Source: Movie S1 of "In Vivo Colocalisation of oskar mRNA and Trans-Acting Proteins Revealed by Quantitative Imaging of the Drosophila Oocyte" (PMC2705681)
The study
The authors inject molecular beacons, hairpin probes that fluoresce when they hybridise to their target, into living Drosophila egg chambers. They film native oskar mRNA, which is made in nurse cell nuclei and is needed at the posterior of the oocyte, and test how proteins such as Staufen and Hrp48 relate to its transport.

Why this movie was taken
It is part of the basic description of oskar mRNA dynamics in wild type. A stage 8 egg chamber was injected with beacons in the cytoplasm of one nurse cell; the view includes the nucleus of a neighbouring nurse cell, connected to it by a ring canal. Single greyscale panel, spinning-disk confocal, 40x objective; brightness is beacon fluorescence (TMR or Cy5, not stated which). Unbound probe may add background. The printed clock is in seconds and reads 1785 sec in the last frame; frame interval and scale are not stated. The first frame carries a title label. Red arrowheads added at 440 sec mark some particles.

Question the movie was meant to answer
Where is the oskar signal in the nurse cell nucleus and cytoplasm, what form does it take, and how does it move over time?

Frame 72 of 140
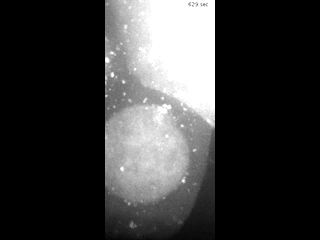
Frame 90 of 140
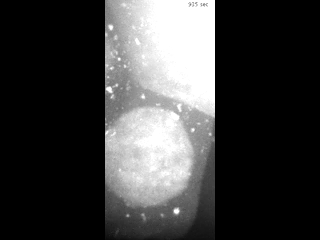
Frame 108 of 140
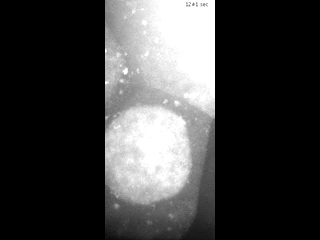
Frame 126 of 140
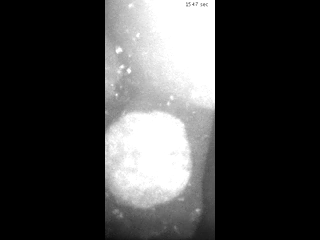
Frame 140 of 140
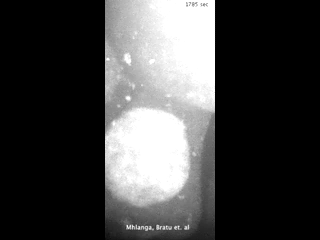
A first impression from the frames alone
The nucleus develops a lasting corner at the attached oskar cluster. Seen: at 629 s the outline here is a smooth arc. From about 833–935 s an angular shoulder forms where the inner cluster lies on the rim, and the edge beside it straightens. A corner stays at about this place to the end, after saturation hides the cluster, and through the temporary flattening of the adjacent edge. The notes describe the flattening but not this vertex. Inference: the site may be mechanically special, for example an envelope patch held by cytoskeleton, an outward fold filled with perinuclear material, or a lamina weak point that also retains RNA. Alternatives: a bright cluster blurred into the saturated haze mimics a corner, the focal plane has shifted, or the nucleus is generally distorted by injection.

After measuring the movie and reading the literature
A nucleus shows a lasting, moving corner
In one fly nurse cell, the nucleus has a lasting corner where a clump of labelled RNA sat on its edge, but a second bend has no matched clump, nuclei in two other movies are misshapen too, and nothing here shows that the RNA causes the corner.

The first reader saw a nurse cell nucleus acquire a corner where a bright oskar cluster lay on its rim. What cannot be tested comes first: there is one nucleus, no envelope or cytoskeleton marker, no 3D stack and no uninjected chamber, so no cause can be established.

The late corner itself is real in the images. In 14 of 14 sampled frames from 88 to 140, the flanks on either side of it turn 53-69 degrees, where a circle gives 33 and a smooth synthetic disc with a bright rim cluster gives at most 49. It is the sharpest rim position in 13 of the 14, with one tie and two narrow wins. The edge beside it is straightened inward of a fitted circle, which glare from a bright clump cannot do.

Two parts of the description do not hold. Before about frame 86 the cluster itself shapes the contour, so "smooth, then angular" is not established. And the corner does not stay put: it moves some 20 degrees round the rim between frames 80 and 104. From frame 84 to 96 the interior texture turns about 12 degrees, the corner 13 and the cluster 15, as if a slowly rotating nucleus carried both. But over frames 78-108 the texture accounts for only about 12 of roughly 23 degrees, and the match is moderate, so rotation is at best a partial account; a focus shift or change of shape may contribute.

Does the cluster explain the bend? A second, weaker bend in the same nucleus persists without a comparable cluster. By eye, Movie S4 shows nurse cell nuclei with an apex, notches and a protrusion, and an Hrp48-mutant nucleus in Movie S9 is lobed, without obvious bright clusters at those features. On the other side, nuclei look round in S2, S3 and S12. So irregular nuclei occur in two of five other movies; they are not universal, and I could not measure their frequency. General distortion, natural or from handling, is the more likely account, but only moderately.

The paper does not mention nuclear outline or rotation in the passages read, and Figure 1C stops at 10 minutes. Its statement that beacons become sequestered in the nucleus explains the saturating haze that hides the cluster later. The nearest paper opened concerns actin cables that position nurse cell nuclei, with short ring-canal cables at stage 8.

What remains is a coincidence in one nucleus between a large RNA cluster and the sharpest bend of its envelope. A lamin marker in 3D, scored at many clusters and random rim sites, in injected and uninjected chambers, would decide it.

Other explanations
1. The cluster or its attachment causes the bend (tether, stiff patch, lamina weak point): about 15%. For: cluster -56 deg and vertex -57 deg in frame 88, and they move together to frame 100. Against: the second bend has no matching cluster; n=1; no marker. 
2. Blur of a bright cluster in saturated haze: about 10% for the late corner, probably a major part before frame 86. For: synthetic clusters reach 49 deg when outside the rim. Against: real late values 53-69 deg, the measured cluster mostly lies just inside the rim (synthetic 37-40 deg), and the right flank lies inside the circle, which added brightness cannot do. 
3. Focal or z shift revealing another section of an already angular nucleus: about 20%. For: plane or projection is not stated for S1; texture correlation falls to 0.53 over frames 84-96; neighbouring cell outlines also move. Against: fitted radius stays 48.5-49.1 px, though the cropped nucleus makes that a weak test. The corner would be real but would not have formed in time.

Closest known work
Nearest opened besides the source: PMC12915960 (by keyword): actin cables and ring-canal baskets position nurse cell nuclei. Same cell type and mechanical theme; differs in being mostly about later stages and having no RNA cluster. Its ring-canal cables are no longer than a few microns at stage 8, which speaks against long cables here. PMC2705681 (source, opened): contains the pixels, does not discuss nuclear shape in the passages read. PMC9340552: tried, not in the open collection. Listings only, not opened: PMC8325156 and PMC11921965 (nuclear envelope budding, including large ribonucleoprotein export) and PMC9210273 (lamina deformation in emerin/BAF mutants, germline stem cells). Left as new: only the coincidence, in one nucleus, of a large oskar cluster with the sharpest bend of the outline.

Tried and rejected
Half-maximum radial edge: leaked to the cell edge, replaced by a gradient path contour. Contours before frame 64: corrupted by labels and particles. Bottom bend before frame 92: jumps near the cropped left border. Cluster centroid after about frame 100: merges with saturated haze. S4 automatic outlines: leaked into haze and box edges, numbers discarded; only the visual comparison is kept, so corner frequency in S4 is not measured. Literature on nurse cell nuclear shape, lamina and rotation gave no direct match in titles and abstracts. Pure rigid rotation as the full account of the vertex movement: rejected, as texture gives about 12 deg against about 23 deg.

